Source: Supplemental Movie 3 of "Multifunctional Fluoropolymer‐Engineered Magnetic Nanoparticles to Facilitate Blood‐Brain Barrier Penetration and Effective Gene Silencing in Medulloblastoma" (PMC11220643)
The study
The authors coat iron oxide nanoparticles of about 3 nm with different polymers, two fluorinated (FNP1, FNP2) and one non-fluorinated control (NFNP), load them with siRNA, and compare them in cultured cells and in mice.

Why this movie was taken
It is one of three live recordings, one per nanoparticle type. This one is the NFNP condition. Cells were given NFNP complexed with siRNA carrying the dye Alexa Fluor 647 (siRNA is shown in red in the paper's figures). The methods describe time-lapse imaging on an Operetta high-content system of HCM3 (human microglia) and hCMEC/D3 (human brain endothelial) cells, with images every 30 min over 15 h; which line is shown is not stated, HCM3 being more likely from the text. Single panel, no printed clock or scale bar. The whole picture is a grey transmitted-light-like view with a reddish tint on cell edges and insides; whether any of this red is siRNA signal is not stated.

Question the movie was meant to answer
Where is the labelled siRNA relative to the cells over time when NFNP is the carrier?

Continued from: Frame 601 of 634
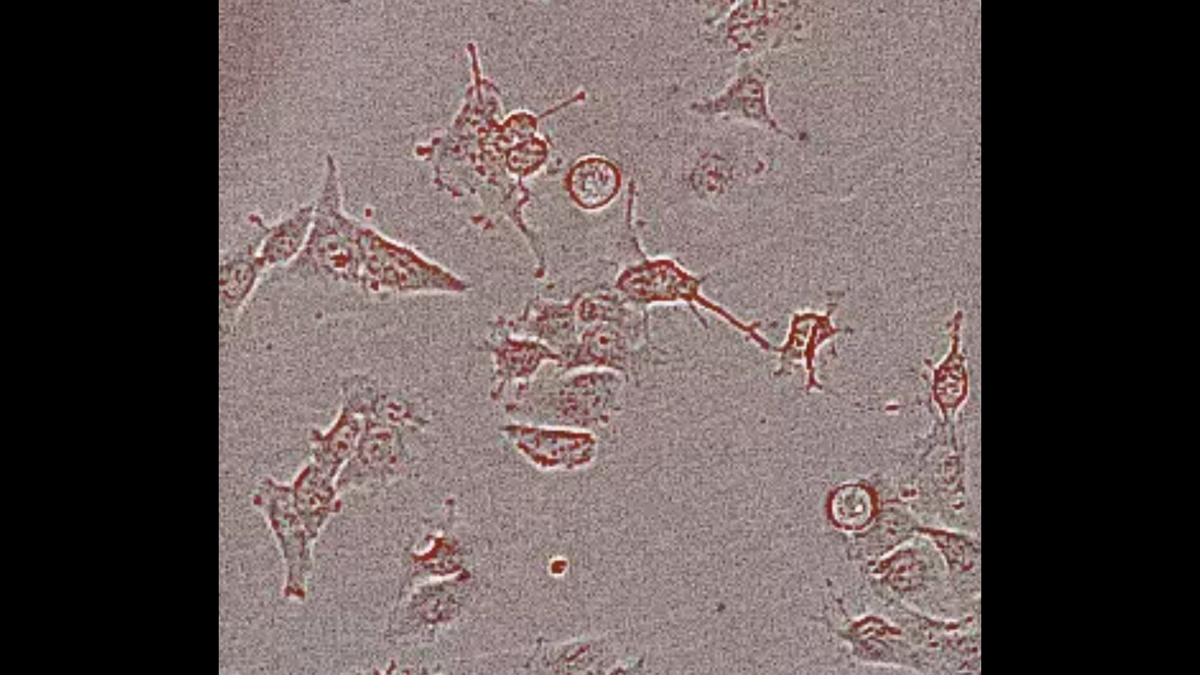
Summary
These adherent human brain-derived cells, probably HCM3 microglia, continually exchanged spreading for contraction, probably through actin-driven protrusion, actomyosin pull and adhesion turnover. The movie holds only 18 different images, each shown for about 33 frames. At the stated 30 min spacing they span 8.5 h; only about 53 min spacing would fill 15 h, so the times below are conditional. At the start (frame 1) the cells were mostly spread and linked in loose groups. By the sixth image (frame 169, 2.5 h at 30 min) the central group had drawn up a taut, inward-curving margin. This relaxed, and by the tenth (frame 301, 4.5 h) the group lay flat and joined as one broad tensioned sheet. Afterwards the links thinned and broke. Two compact bodies rose beside the large upper cell (frame 435), the thin central cell contracted into a triangle on a narrow strand (frame 469, 7 h), and it then separated (frames 501–535). By the last image (frame 569, 8.5 h) it and a right-hand cell were smooth spheres, while other cells stayed attached. Frame 601 is that image held. In other systems, carriers like NFNP enter by endocytosis and their siRNA must escape endosomes, a step thought to be very inefficient (PMC9968291); neither step was identifiable here.

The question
The movie gives a limited, mainly negative answer: no labelled siRNA is seen to build up inside the cells or on their surface with NFNP. The tint was present in frame 1, follows dark refractile edges, nucleoli and granules, and does not grow: bright, strongly tinted points cover 0.5% of the view in both the first and last image. By the same measure the FNP1 companion movie rises from 0.1% to 4.9%, with bright clusters filling the cell bodies around the nuclei, so a load that strong would have been recognisable. This suggests much weaker visible NFNP uptake than FNP1's, but the movies' tint levels differ from the start, so display settings may differ and a faint load could be hidden. The first part of the FNP2 movie shows no rise either, so the difference cannot be credited to fluorine alone. These same cells also appear in a wider view at the end of the Movie 2 file, so the condition labels deserve checking. A separate Alexa Fluor 647 channel at matched exposure, with membrane and lysosome markers, would locate any weak signal.

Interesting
First, two cells became smooth, unblebbed spheres late (right-hand by frame 535, central by 569), while two smaller bodies beside the upper cell stayed compact from 435. Mitotic rounding or a recent division could explain some of this, but the central cell's stepwise retraction fits adhesion loss equally well; early death is also possible. I am confident in the rounding, not its cause. Longer imaging with a DNA dye, a caspase reporter and carrier-free controls would distinguish these.

Second, the broad sheet at frame 301 gave way to smaller, separate bodies with thin processes by 469–569. The wider view shows small, rounded cells and knobbed clusters across the culture by the end, whereas the FNP1 cells ended in a broad, connected network. Contractility may have risen or adhesion weakened through carrier stress, culture conditions or normal dynamics. I am fairly sure of the change, but no untreated culture is shown, so not of its cause. Untreated and polymer-only controls, ROCK inhibition and paxillin imaging would test it.

Third, the compact neighbour of the elongated cell contains a straight, refractile bar from frame 1 to 469, which then appears continuous with a stiff outward process. A similar bar lies in the lone lower cell from about 135 to 469 and is gone by 501. Such loss favours a membrane fold, though a crystal or engulfed material is possible. The first bar's presence at the start argues against gradual cargo build-up. Polarised light, confocal sections and electron microscopy would identify it.

